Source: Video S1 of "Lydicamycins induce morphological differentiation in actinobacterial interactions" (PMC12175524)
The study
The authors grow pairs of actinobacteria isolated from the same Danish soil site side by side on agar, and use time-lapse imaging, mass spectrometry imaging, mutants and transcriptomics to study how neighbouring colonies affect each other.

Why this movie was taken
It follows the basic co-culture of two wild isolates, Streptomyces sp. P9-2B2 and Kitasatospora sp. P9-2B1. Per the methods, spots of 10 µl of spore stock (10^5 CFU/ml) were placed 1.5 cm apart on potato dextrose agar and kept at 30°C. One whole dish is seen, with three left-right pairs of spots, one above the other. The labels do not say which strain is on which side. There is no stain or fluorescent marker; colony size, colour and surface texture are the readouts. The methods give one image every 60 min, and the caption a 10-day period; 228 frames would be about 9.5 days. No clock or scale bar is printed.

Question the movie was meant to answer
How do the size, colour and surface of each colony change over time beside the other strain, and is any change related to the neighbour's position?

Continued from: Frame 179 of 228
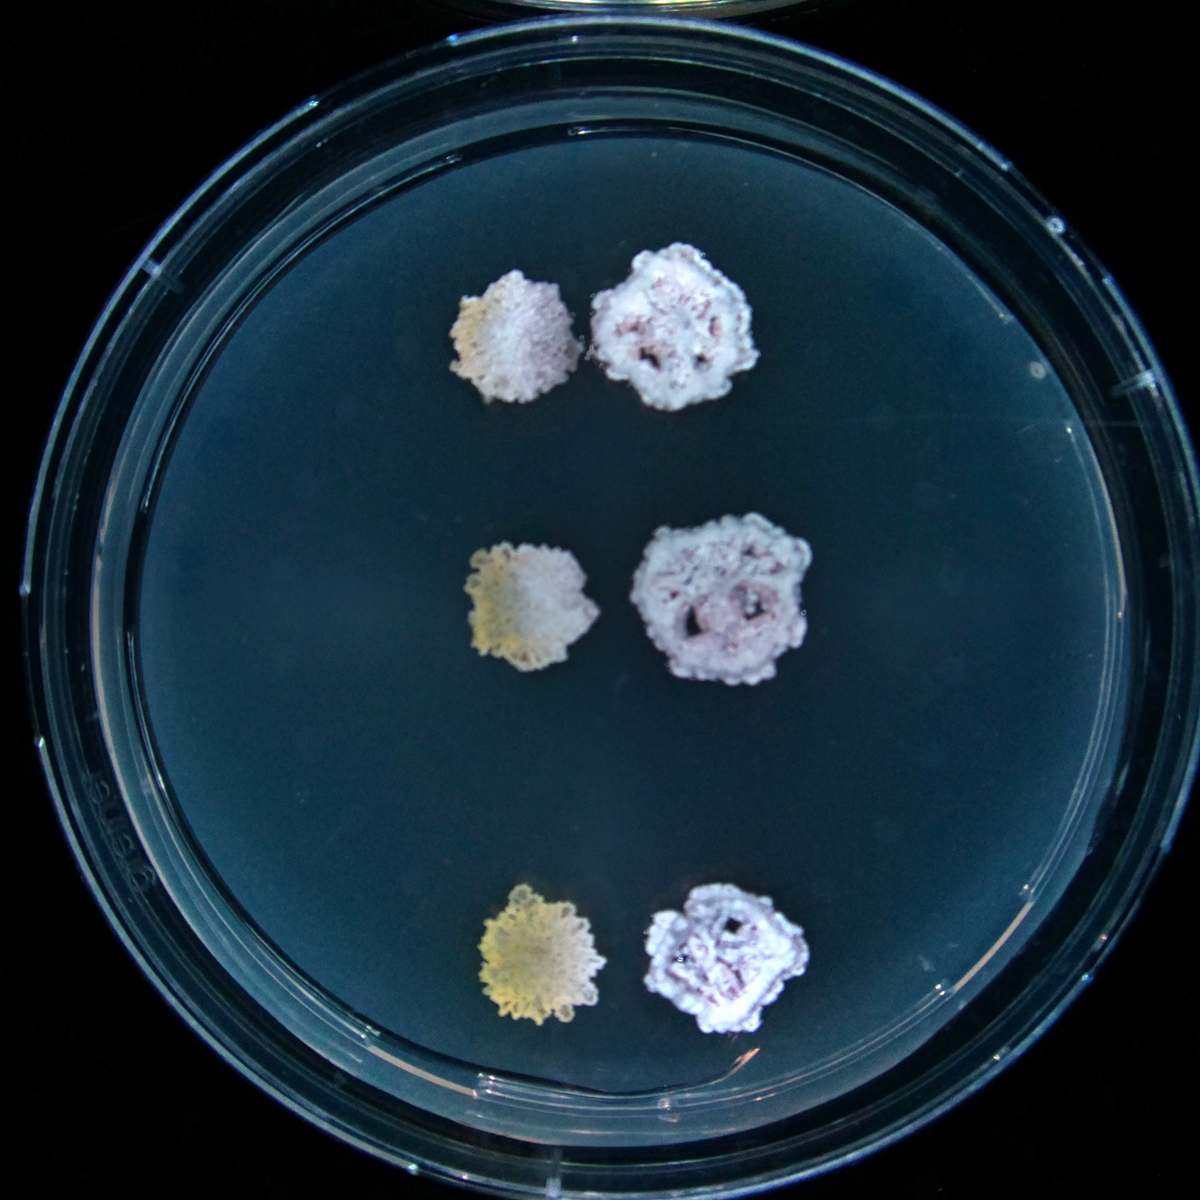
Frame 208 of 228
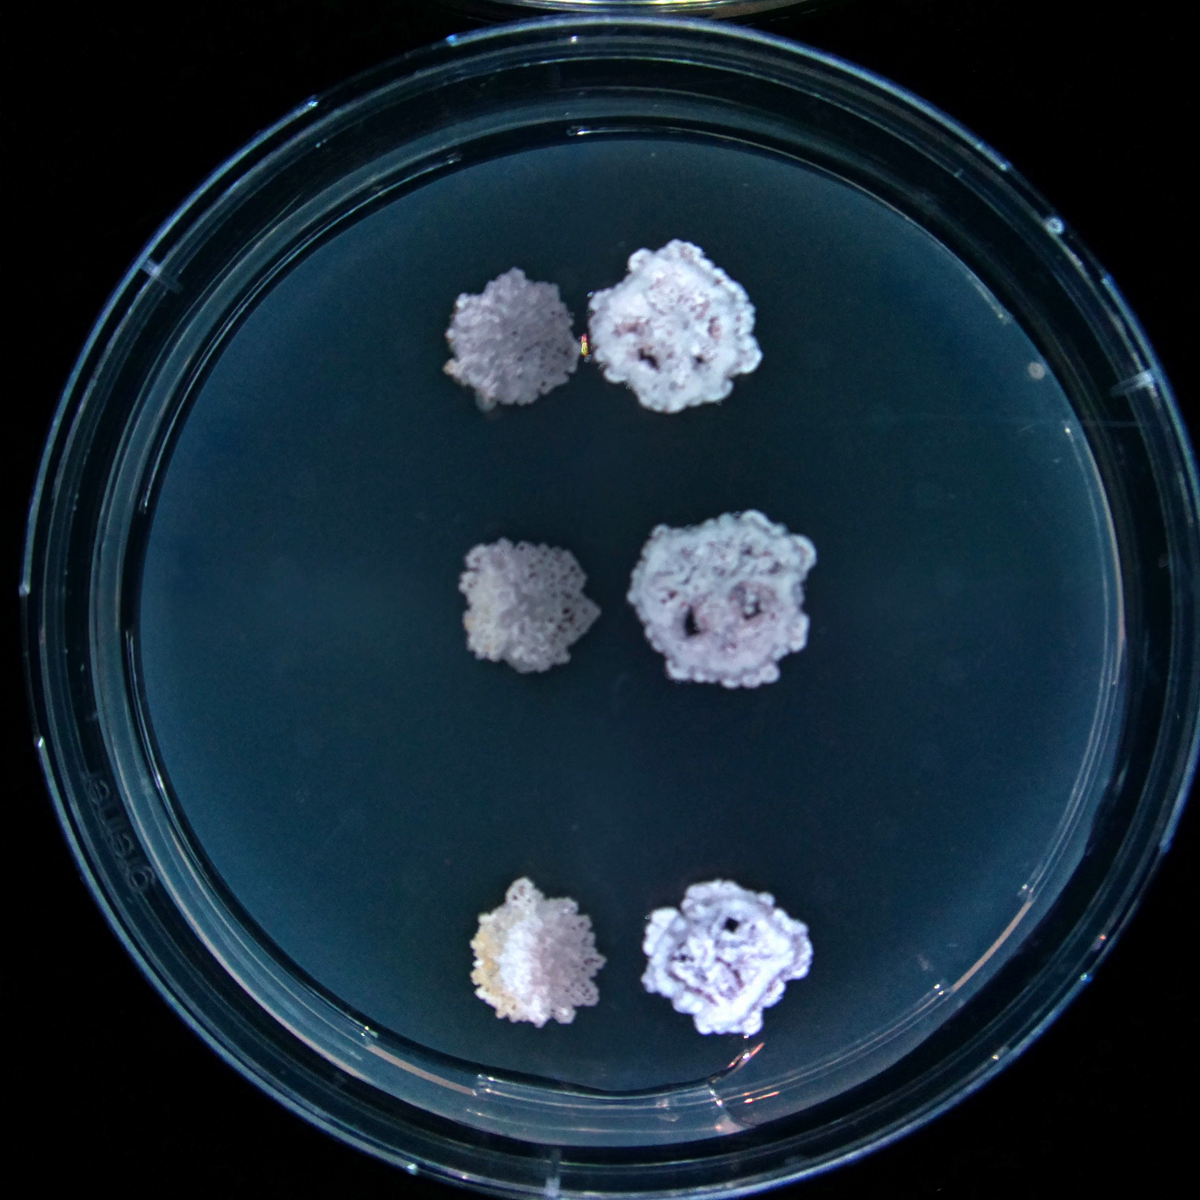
The left-hand strain probably moves from raising aerial hyphae to maturing spores, again starting on the side facing its neighbour. White cover spreads across nearly all of the middle colony and most of the lower one, leaving yellow-orange mycelium only at the lower colony's far edge. The grey front follows it: the upper colony, already greying on its near side, is grey nearly throughout by the end; the middle one greys from its near side within the first 5 hours or so and is now largely covered; the lower one begins about 10 hours before the end and is roughly half grey. Many streptomycetes deposit grey spore pigment at this stage, but collapse or wetting of aerial hyphae could look similar. The dark specks in grey areas may be droplets or pits.

At each site grey comes roughly 20 to 25 hours after the pale layer first replaces yellow, in all three colonies. That steady interval suggests that the neighbour's side sets when development begins, and that the later steps then run on their own schedule.

The repeated direction strengthens a partner-linked effect on developmental timing, with signalling and depletion still unseparated. Spread of the left-hand colonies slows to roughly 0.3 to 0.7 mm, as expected when resources shift to development. The right-hand mats creep outward without a directional change. The bright fleck in the upper gap is probably light refracted by fluid, so it is not evidence of pigment.

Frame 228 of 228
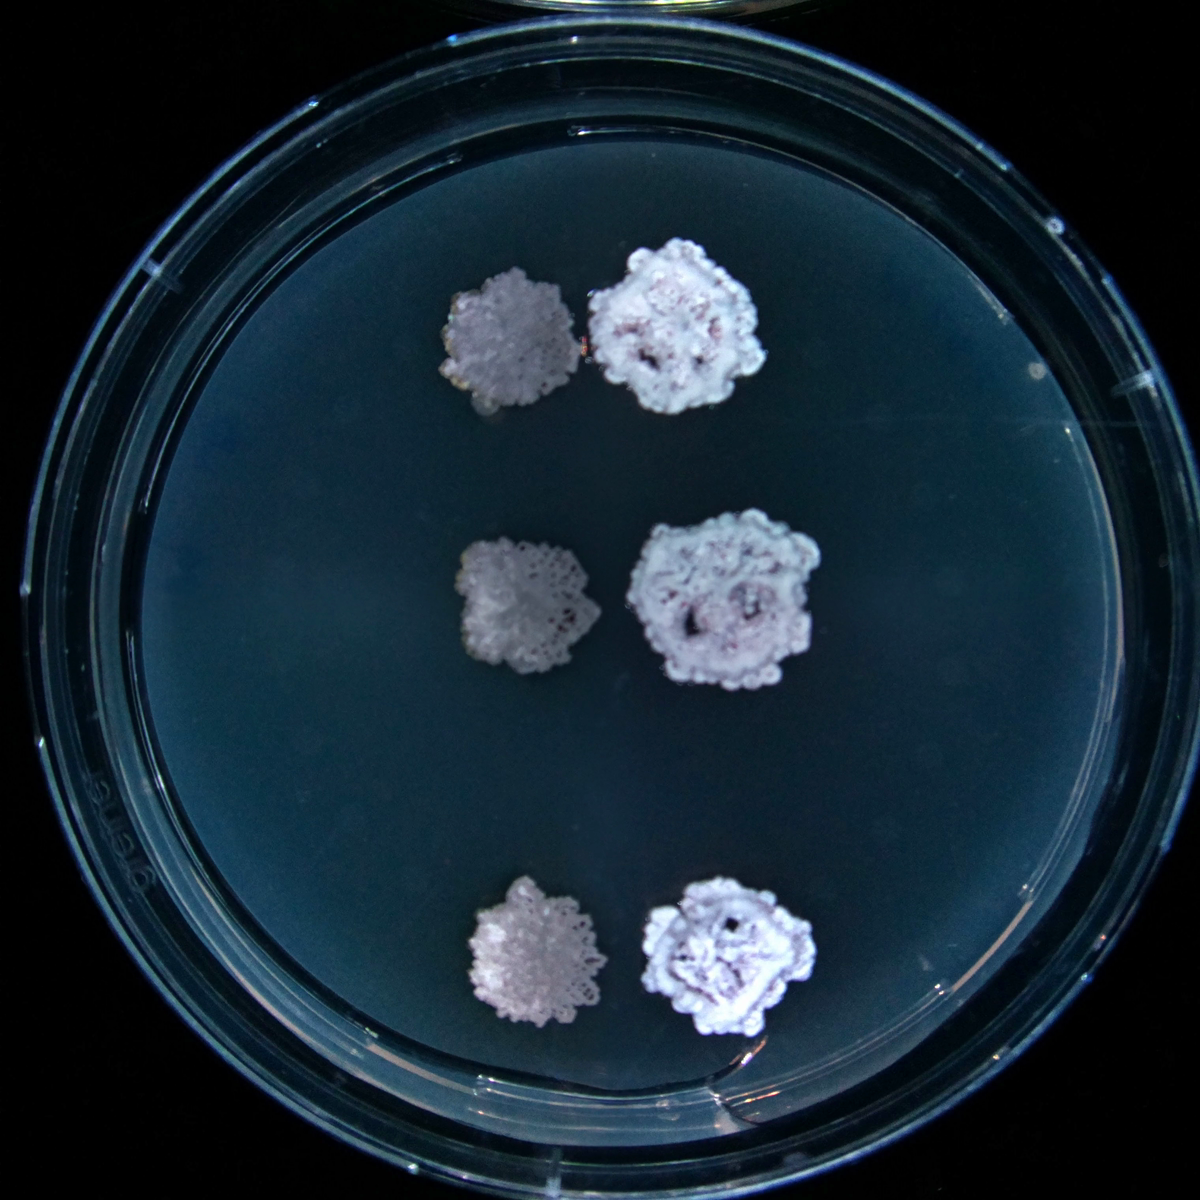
The left-hand strain finishes its developmental turnover in these last 20 hours, as the wave reaches the side away from its neighbour. In the lower colony, pale cover, probably aerial hyphae, hides most of the remaining yellow-orange mycelium within about 7 to 10 hours. Grey-mauve then spreads from the near side, leaving the far part palest. The middle colony greys almost to its far edge, while the upper one stays grey. This fits spore maturation following aerial growth, though spores cannot be resolved.

Both strains now add only a few tenths of a millimetre, mainly on their outer sides. Facing edges barely move and the upper gap stays open, which fits depleted or inhibitory agar between partners.

Across the movie, all three left-hand colonies yellowed, paled and greyed from the partner's side, most weakly in the lower colony's yellowing, whereas the right-hand strain showed no comparable pattern. Within this movie, a diffusible signal, pH change and nutrient depletion remain unseparated. In the paper's companion movie, Kitasatospora P9-2B1 beside a lydicamycin-deficient Streptomyces yellows early and then stays yellow, with only patches of pale or grey at its edge. That points to lydicamycin, or something that depends on it, as needed for the later white and grey steps but not for the yellow pigment.

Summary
Two filamentous bacteria grew from spore spots as hyphal mats, sharing diffusible nutrients and metabolites through the agar. The right-hand strain formed visible mycelium from about 12 h and had a continuous mat by 25 h. It whitened, probably by raising aerial hyphae, around 48–65 h. Its mats wrinkled, tore mostly from 83 h to about 100 h, then partly refilled while widening slowly into lobed colonies. A solo Streptomyces P9-2B2 colony, filmed separately, whitens, tears and refills in the same way, so the right-hand strain is probably P9-2B2 and the left-hand one Kitasatospora P9-2B1.

The left-hand strain grew as smaller, compact, unwhitened mycelium for nearly four days. It turned yellow from about 90 h in the upper pair, 105 h in the middle one and 115–125 h in the lower. Pale cover, probably aerial hyphae, followed from about 145 h, 157 h and 171 h respectively. Grey, probably spore maturation, came next, from about 172 h, 181 h and 197 h. By 227 h both strains had nearly stopped spreading, and the upper gap remained open.

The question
The movie answers the descriptive part clearly. The right-hand colonies enlarged, whitened and tore without a consistent bias toward the partner (frames 57–92). All three left-hand colonies yellowed, paled and greyed from the partner-facing side, earliest in the closest pair (frames 89–228). Yellow took about 20 h to cross the upper and middle colonies and about 10 h in the lower, where the bias was weakest. Facing edges nearly stopped late, while outer edges crept on (frames 208–228).

The cause needs the companion movies. With P9-2B2 on the opposite side of Kitasatospora P9-2B3 (Video S2), the partner again changes first on the side facing it, so a fixed gradient across the dish is unlikely. Beside a lydicamycin-deficient P9-2B2 (Video S6), Kitasatospora P9-2B1 yellows early and stays yellow, with only patches of pale or grey at its edge. Lydicamycin, or something depending on it, is therefore probably needed for the partner to proceed to aerial growth and sporulation, whereas yellow pigment does not need it. The early yellowing there also allows that wild-type P9-2B2 slows its partner's early growth. Video S6 shows one pair under different lighting and a solo Kitasatospora is not among the movies, so depletion and pH are weakened rather than excluded.

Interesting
1. The right-hand mats tore and partly refilled, exposing reddish-brown mycelium. Growth stress in an anchored mat could open fresh surface for regrowth. Tearing is fairly certain and needs no neighbour; its cause is not known. The lydicamycin-deficient strain, alone, shows no comparable tears, so mat strength may differ between them. Tracking surface height at different agar stiffness and humidity would test this.

2. The left-hand strain's grey layer carries dark pits or open loops, densest on the partner's side in the middle and lower colonies (frame 228). These could be exuded droplets, wetted spores or lysed aerial hyphae. The asymmetry is moderately certain, its nature unknown. Cryo-electron microscopy and viability staining of near and far sectors would help.

3. The middle left-hand colony yellowed before the lower one although their gaps were then similar, but its partner was wider (about 12.5 against 11 mm). In Video S2 the partner of the smallest P9-2B2 colony also changes last, although that pair is in the upper position. Producer biomass may set the dose of a cue or the degree of depletion. This is still a weak inference from few pairs. Varying partner inoculum and distance independently, with purified lydicamycin and nutrient supplementation, would test it.

